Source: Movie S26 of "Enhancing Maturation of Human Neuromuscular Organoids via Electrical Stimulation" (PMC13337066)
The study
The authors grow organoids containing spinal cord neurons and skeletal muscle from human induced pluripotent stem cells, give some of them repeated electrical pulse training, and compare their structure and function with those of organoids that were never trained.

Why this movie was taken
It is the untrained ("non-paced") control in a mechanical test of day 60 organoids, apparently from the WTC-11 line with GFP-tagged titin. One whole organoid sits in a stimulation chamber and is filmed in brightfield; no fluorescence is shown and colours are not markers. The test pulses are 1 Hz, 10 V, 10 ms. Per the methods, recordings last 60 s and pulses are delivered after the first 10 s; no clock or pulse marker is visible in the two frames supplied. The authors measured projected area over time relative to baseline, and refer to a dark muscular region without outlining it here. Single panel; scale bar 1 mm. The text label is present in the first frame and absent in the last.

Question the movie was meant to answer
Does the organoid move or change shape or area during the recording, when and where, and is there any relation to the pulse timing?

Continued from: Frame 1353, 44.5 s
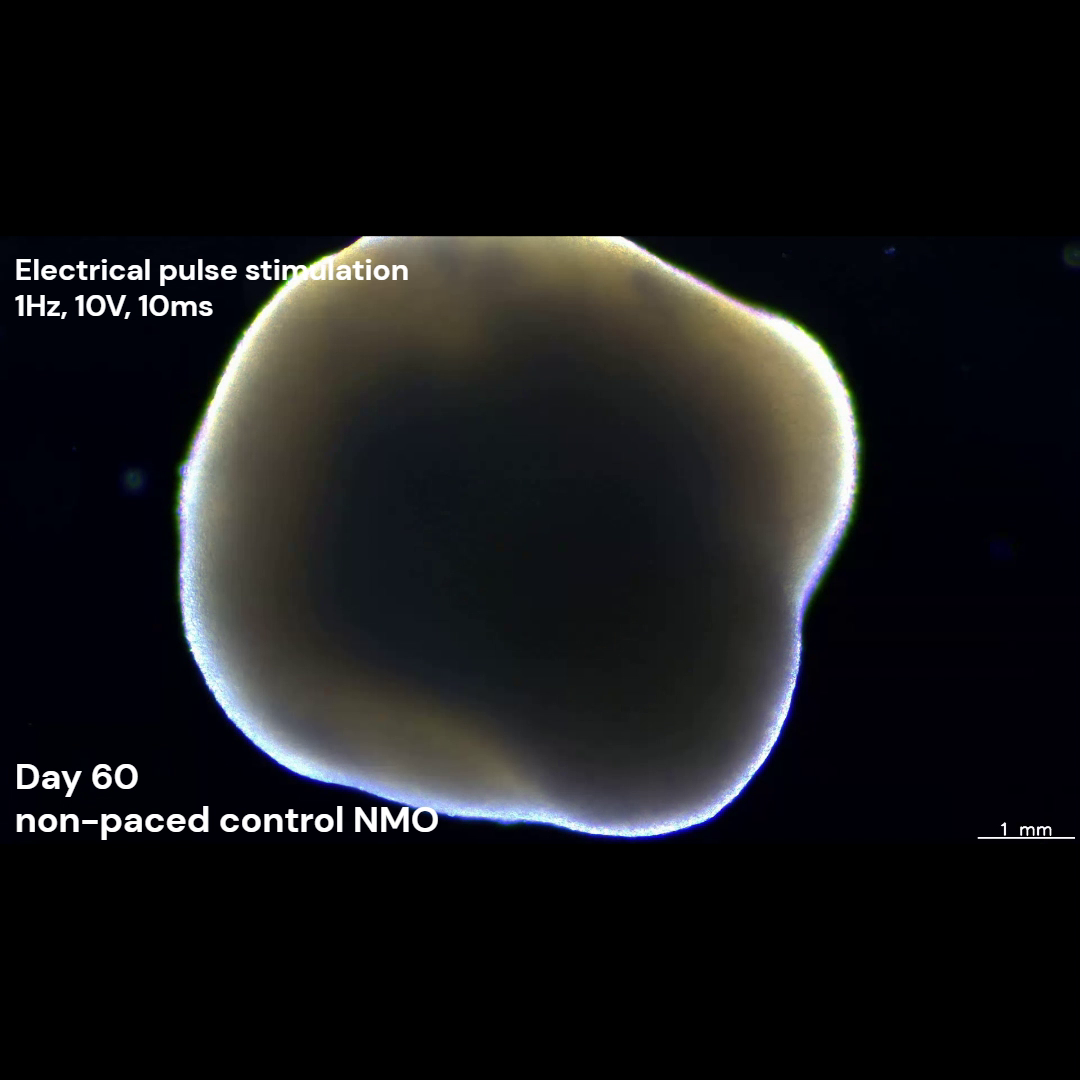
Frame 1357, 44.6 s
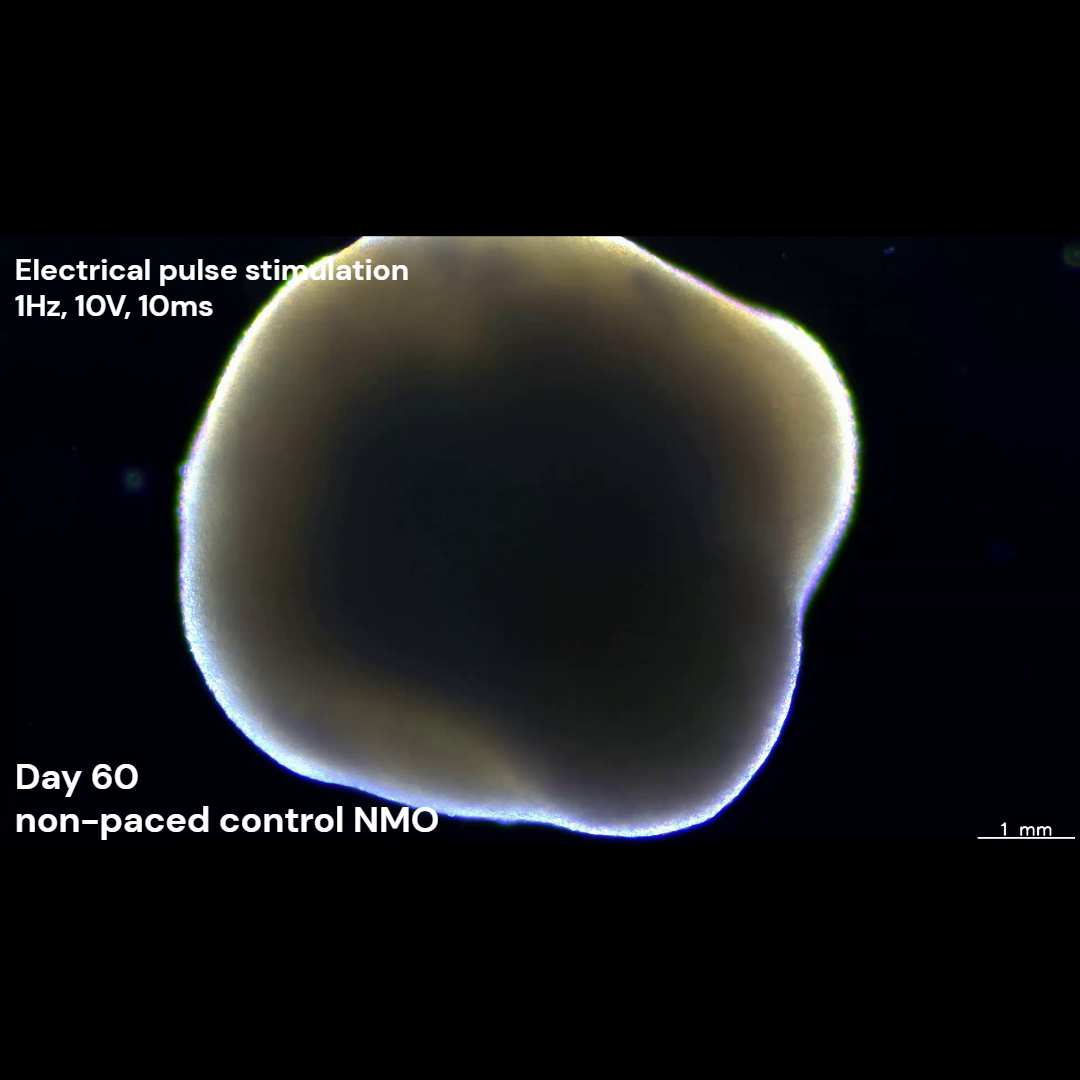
The muscle is at the turning point of a twitch over this tenth of a second. The dark lobe stays about 23 to 24 µm inside its resting outline, while the lower margin beside the pale tongue has begun to move back out, by about 2 µm. The contraction is therefore ending first, or recoiling faster, at the lower margin, a small difference close to the limit of what can be resolved.

Relaxation begins as calcium returns to the sarcoplasmic reticulum and cross-bridges detach; elastic tissue, including titin within the sarcomeres, then helps restore length. The two stretches may relax at slightly different speeds because their fibres differ, or because the tissue attached to each has a different stiffness. The flank facing the open medium stays almost still, as it does through the whole twitch, so its stillness says nothing about whether the muscle is active.

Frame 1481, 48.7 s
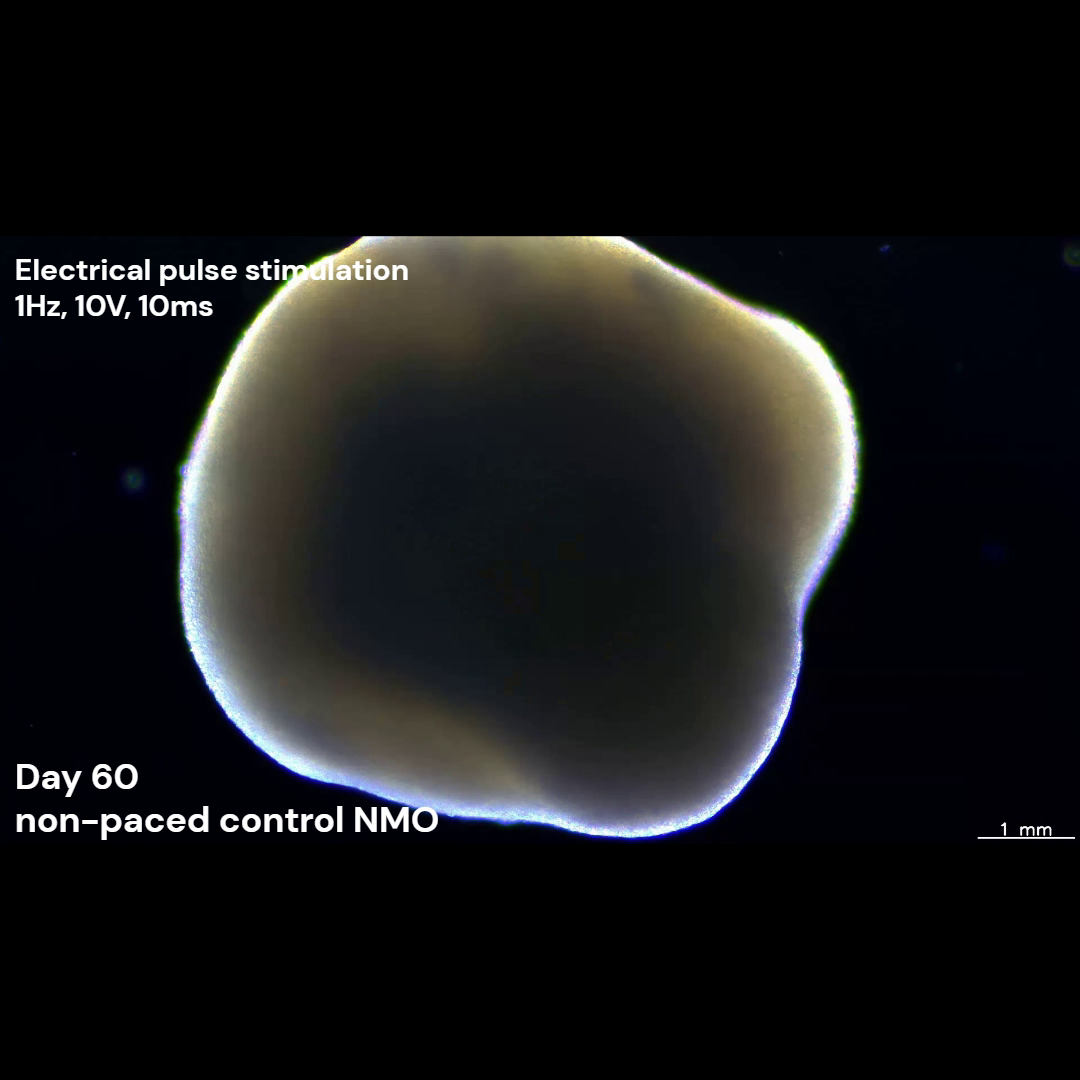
The untrained muscle twitches four more times in step with the expected pulses. The dark lobe moves by about 10 to 11 µm with each, the lower margin by about 12 µm, and at 48.7 s both are close to their relaxed position. The muscle still answers reliably after nearly 40 pulses, but the movement is small for a body about 7 mm across.

Poor mechanical coupling could limit it. In the body, tendons carry fibre force to bone, and in many engineered muscles anchoring posts keep fibres aligned under tension. This free organoid has no visible anchor, so its fibres probably spend much of their force stretching neighbouring tissue. In other engineered human muscle, chronic electrical stimulation enlarges the myotubes and raises force (PMC11464147). The modest but regular twitch seen here is the starting point against which training would have to show an added benefit; this movie alone cannot do so.

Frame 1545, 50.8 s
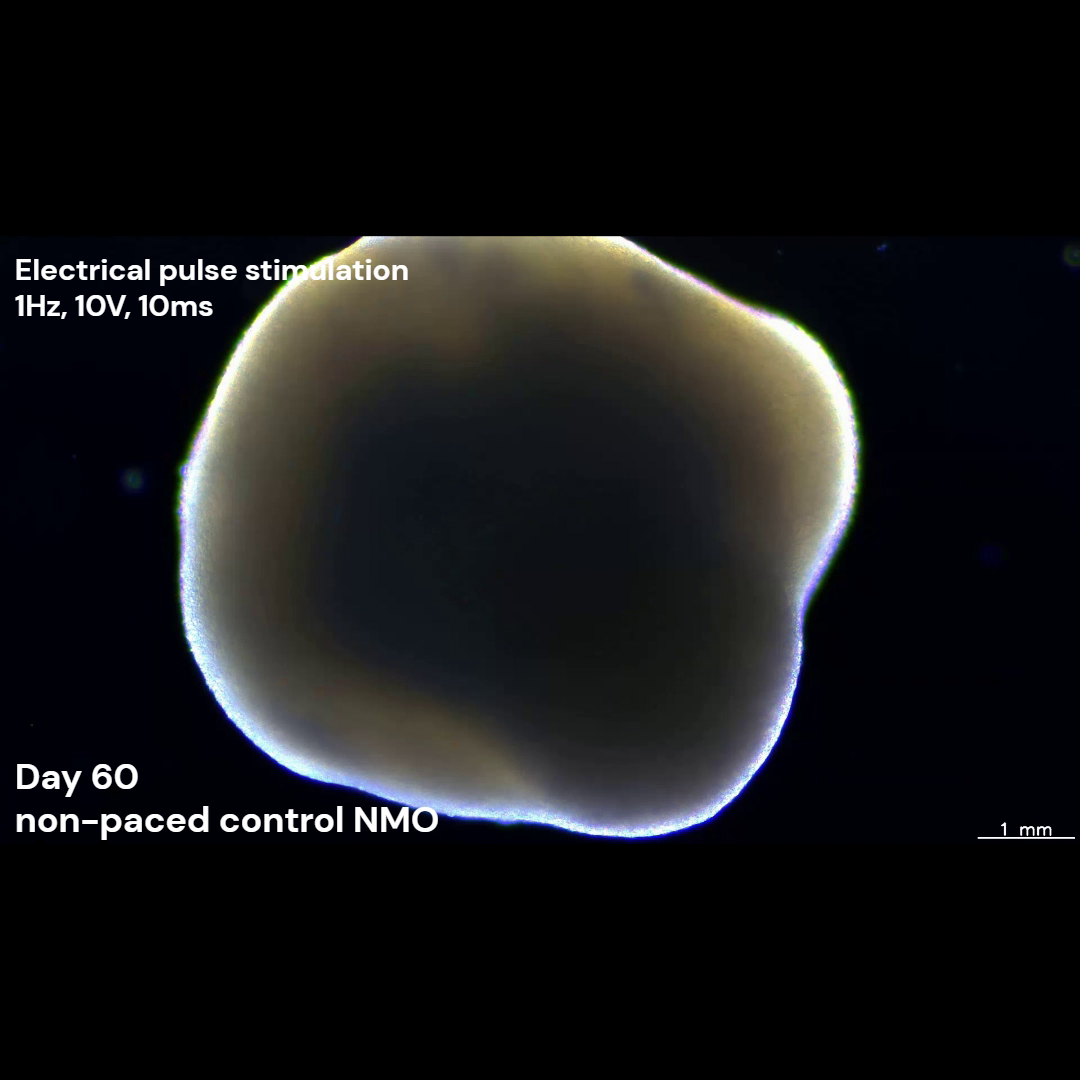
The untrained muscle contracts twice more and is nearly relaxed again at 50.8 s, with the dark lobe about 15 µm inside its resting outline. Each twitch draws the flank below the indentation in by about 11 µm and the lower margin by about 12 µm, while the lobe's tip between them moves by only 2 to 3 µm. The organoid is thus pinched locally rather than shrinking evenly.

Muscle keeps nearly constant volume as it shortens, so fibres pulling in one direction should thicken across it. At this small twitch size no clear outward bulge appears along the visible margin, and the displaced tissue may instead move toward or away from the viewer, where this projection cannot see it. Local pulling of this kind changes projected area very little: a uniform 1% loss of area in a body this size would move each side by about 17 µm, and here only two short stretches move by that order.

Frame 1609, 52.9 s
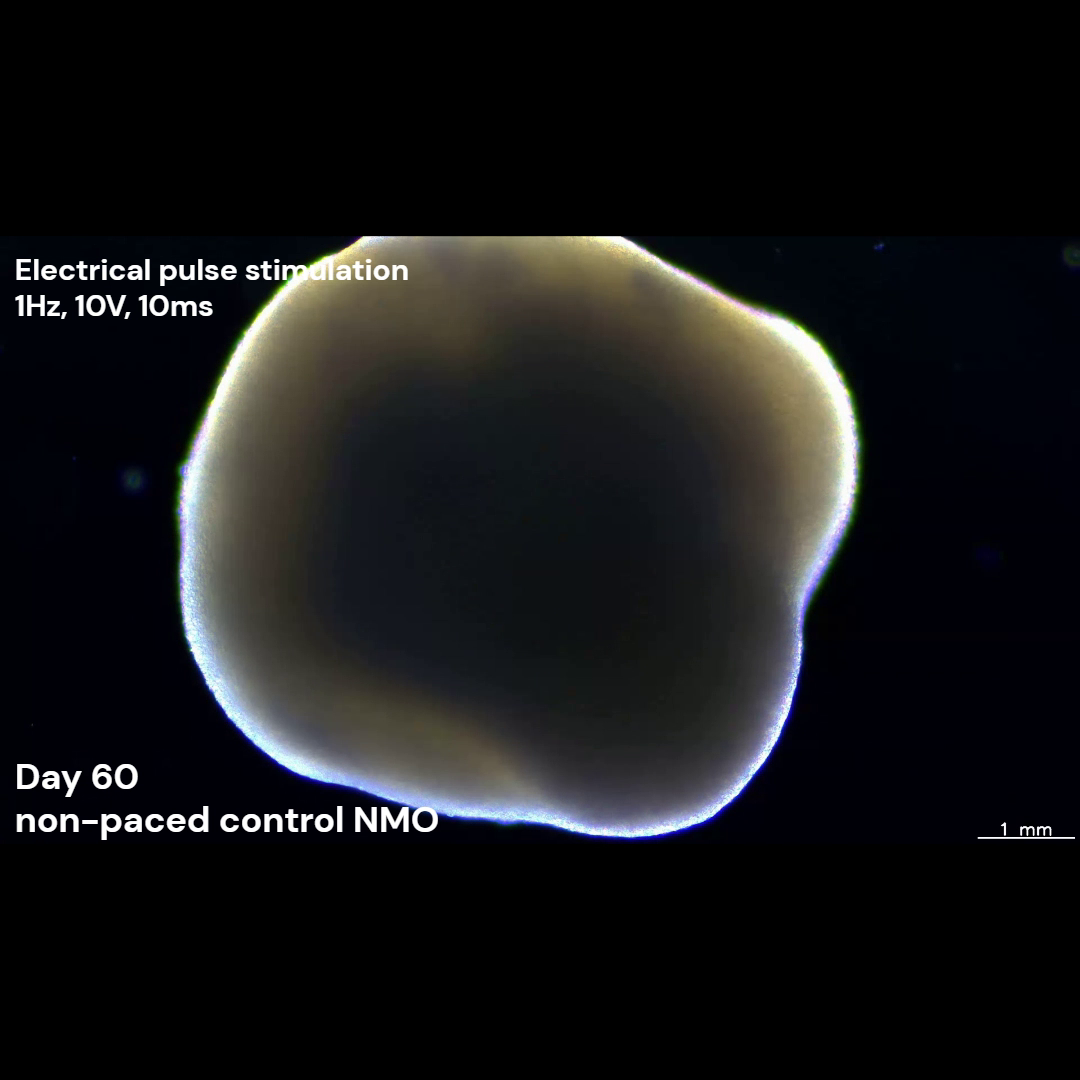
The untrained muscle twitches twice more, and at 52.9 s it is fully into the relaxed phase, just before another contraction. The dark lobe then sits about 13 µm inside its resting outline and the lower margin about 6 µm inside, so relaxation between pulses has become more complete, particularly at the lower margin.

No pulse has been missed so far, which is informative about excitation. In immature cultured fibres a depolarised resting voltage can inactivate sodium channels and make action potentials harder to trigger. If that were severe here, responses should fail or alternate. Instead a similar movement follows about every second, so at least one group of fibres recovers excitability fully between pulses, or is depolarised directly by the long 10 ms pulse. Other fibres may still fail to respond, and would be invisible to this test. Voltage or calcium imaging could show what fraction is recruited.

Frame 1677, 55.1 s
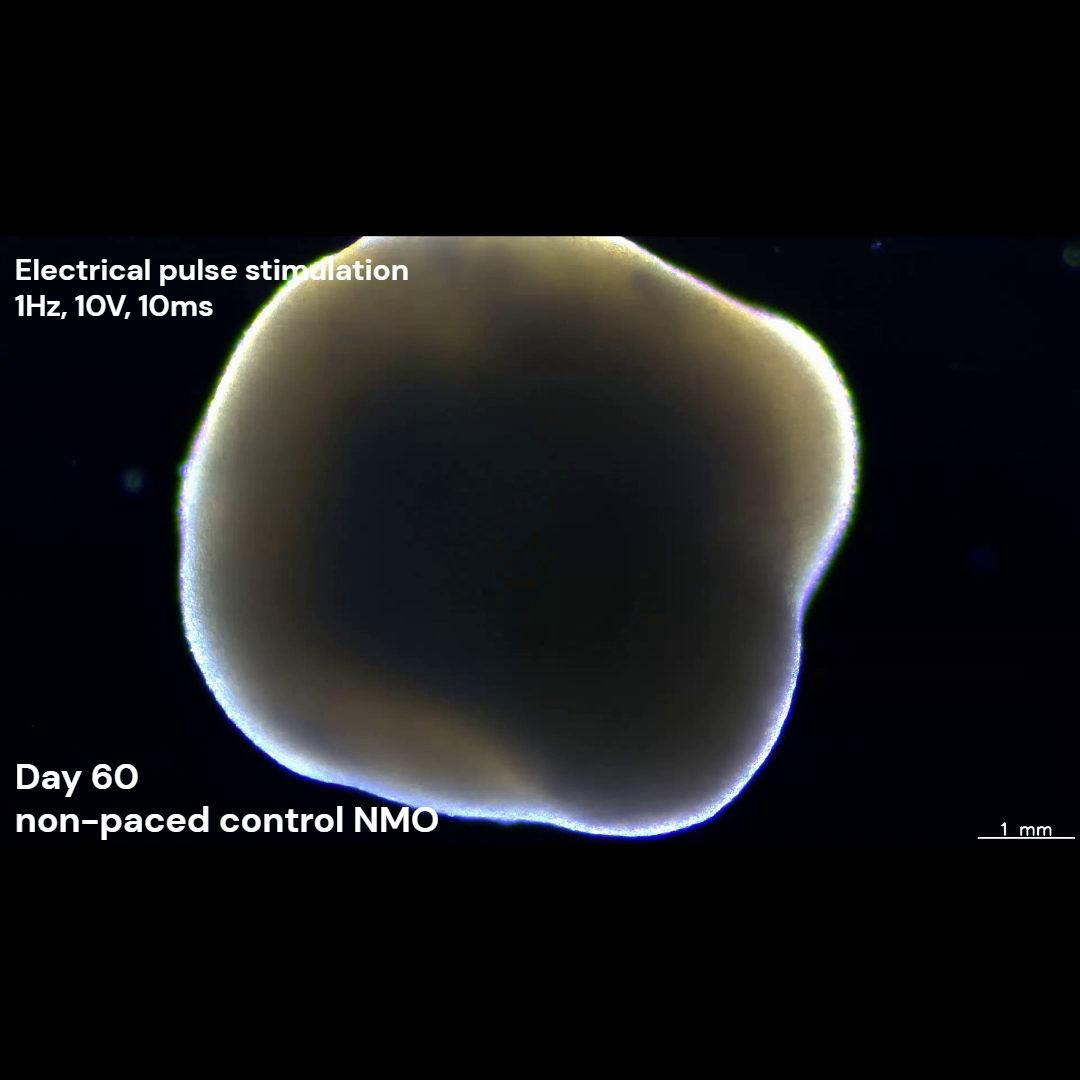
The untrained muscle completes two more twitches and is near the peak of a third at 55.1 s. The dark lobe is then about 21 µm inside its resting outline, having been 13 µm inside at 52.9 s, and the lower margin has moved from 6 to 17 µm inside. The surface cells on the opposite flank again move by only a micrometre or so.

The movement of the rim carries some weight. Large organoids without blood vessels are often reported to have necrotic cores because oxygen cannot diffuse far enough (PMC6695443), so working fibres here probably lie near the surface. Strong local displacement close to the margin fits fibres within or just beneath the rim on the dark side, while the nearly motionless opposite flank fits a rim with little responding muscle. Its tissue could instead be stiffer or its fibres poorly aligned with the field; brightfield cannot show which.

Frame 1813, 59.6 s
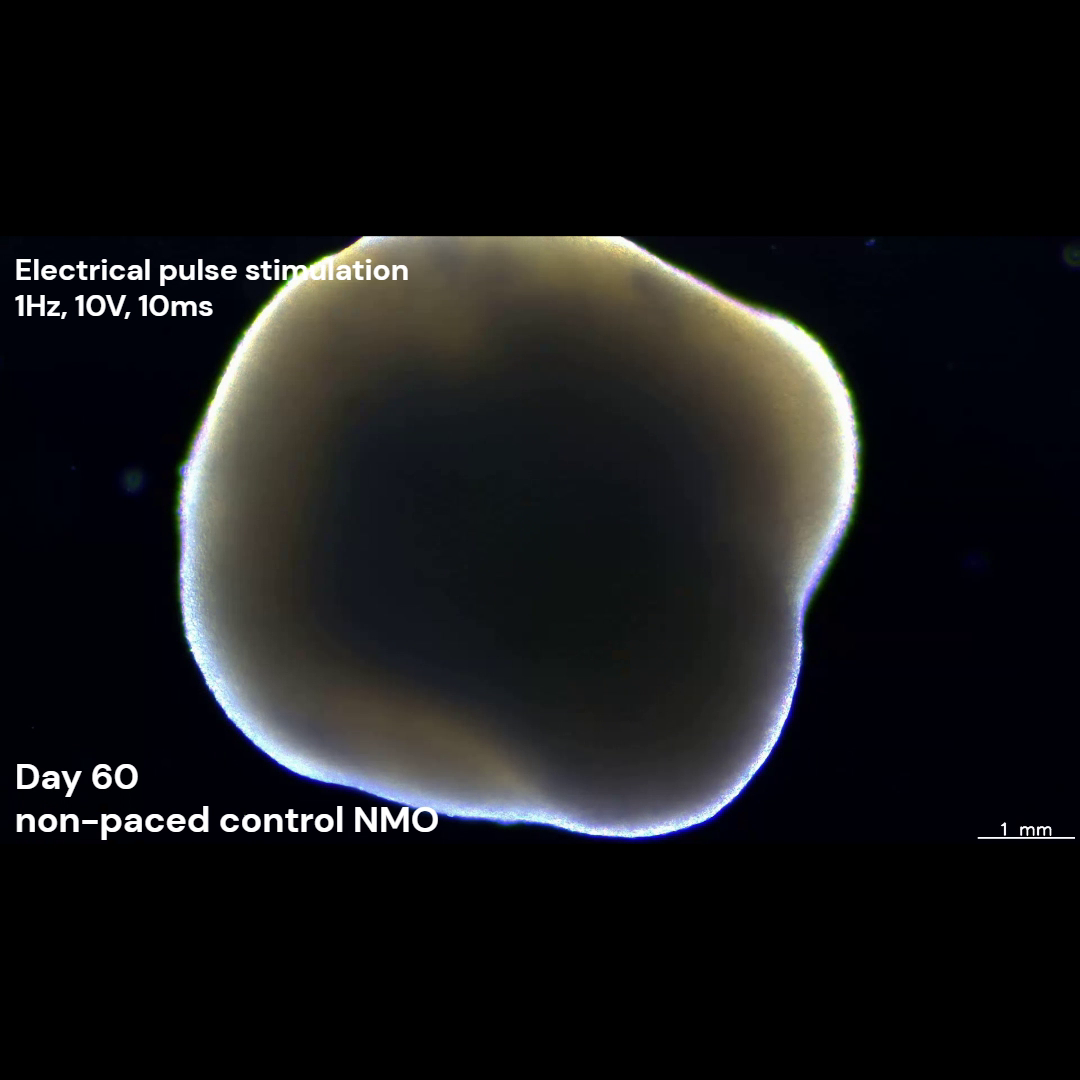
The untrained muscle follows about four more pulses and at 59.6 s is relaxed, just before another twitch. The dark lobe sits about 12 µm and the lower margin about 6 µm inside their resting outlines; each twitch adds roughly 10 µm to this.

About 50 contractions have now followed one another at close to 1 Hz, none of them present before stimulation. My first reading of a pulse-triggered contraction therefore holds. Excitation, calcium release and cross-bridge force all work in at least part of this untrained muscle. The response is small and local: across the middle of the body, projected area fell by about 0.3% at the first pulses and is now only about 0.1% below baseline. What remains open is the route. The pulse may act on the muscle membrane or on motor axons, and blocking acetylcholine receptors during stimulation would test how much of the twitch depends on neuromuscular transmission.

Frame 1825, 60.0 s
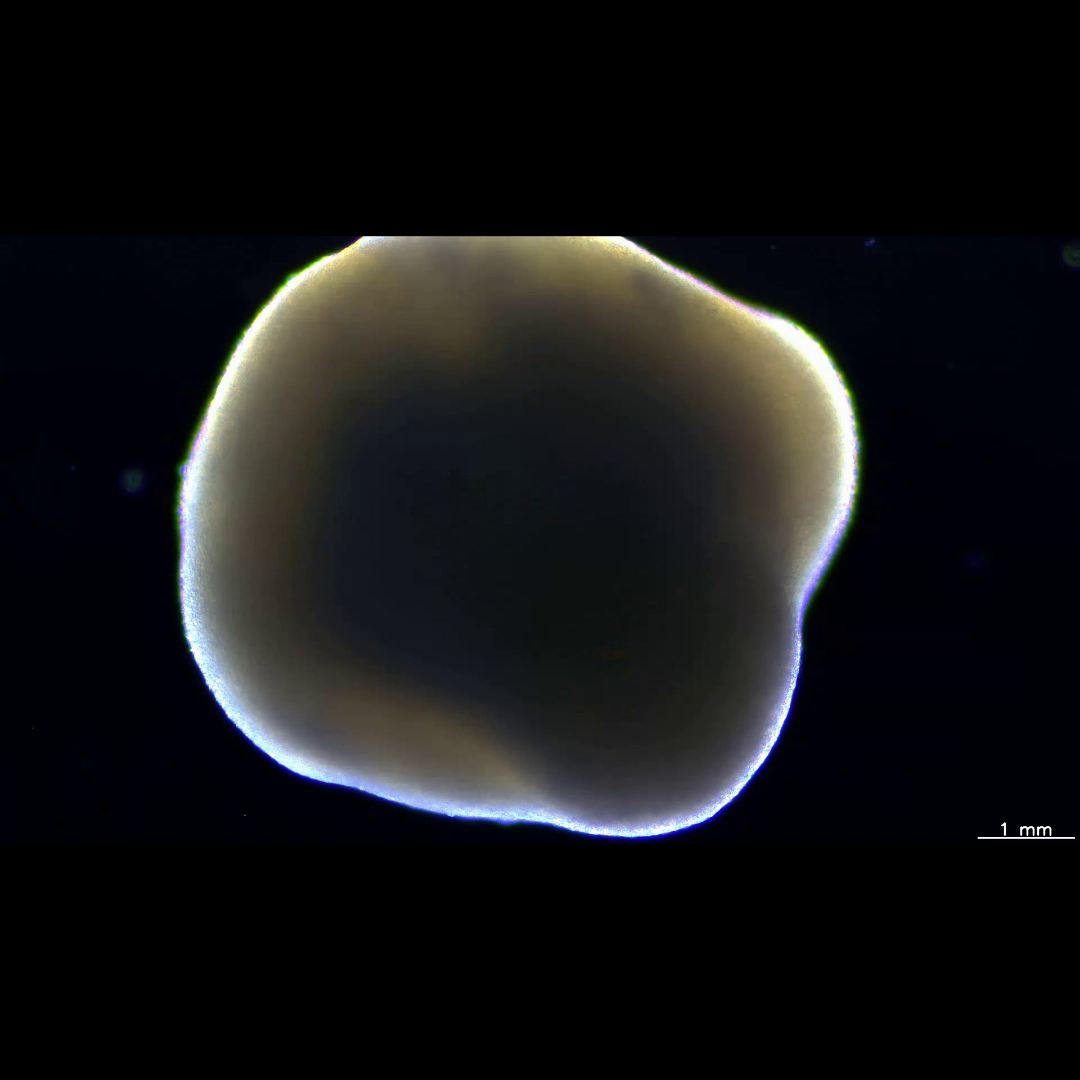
The untrained organoid ends the recording with another twitch. From its relaxed position at 59.6 s, the dark lobe pulls in by about 10 µm, to 22 µm inside its resting outline at 59.9 s, and is still held there at 60.0 s; the lower margin pulls in by a similar amount and has just begun to ease. The flank facing the medium, with its small bumps, hardly moves, as in earlier twitches.

The contraction rises after the stimulation label has disappeared at 59.7 s, together with the sample label. This does not show activity outlasting the pulses: the twitch begins at about the same moment in the regular cycle, so a pulse was probably delivered as usual and the text simply ended. The movie stops before any pulse-free period, so it cannot show whether the lobe would return fully to its resting outline or whether rhythmic contraction would stop with the pulses.

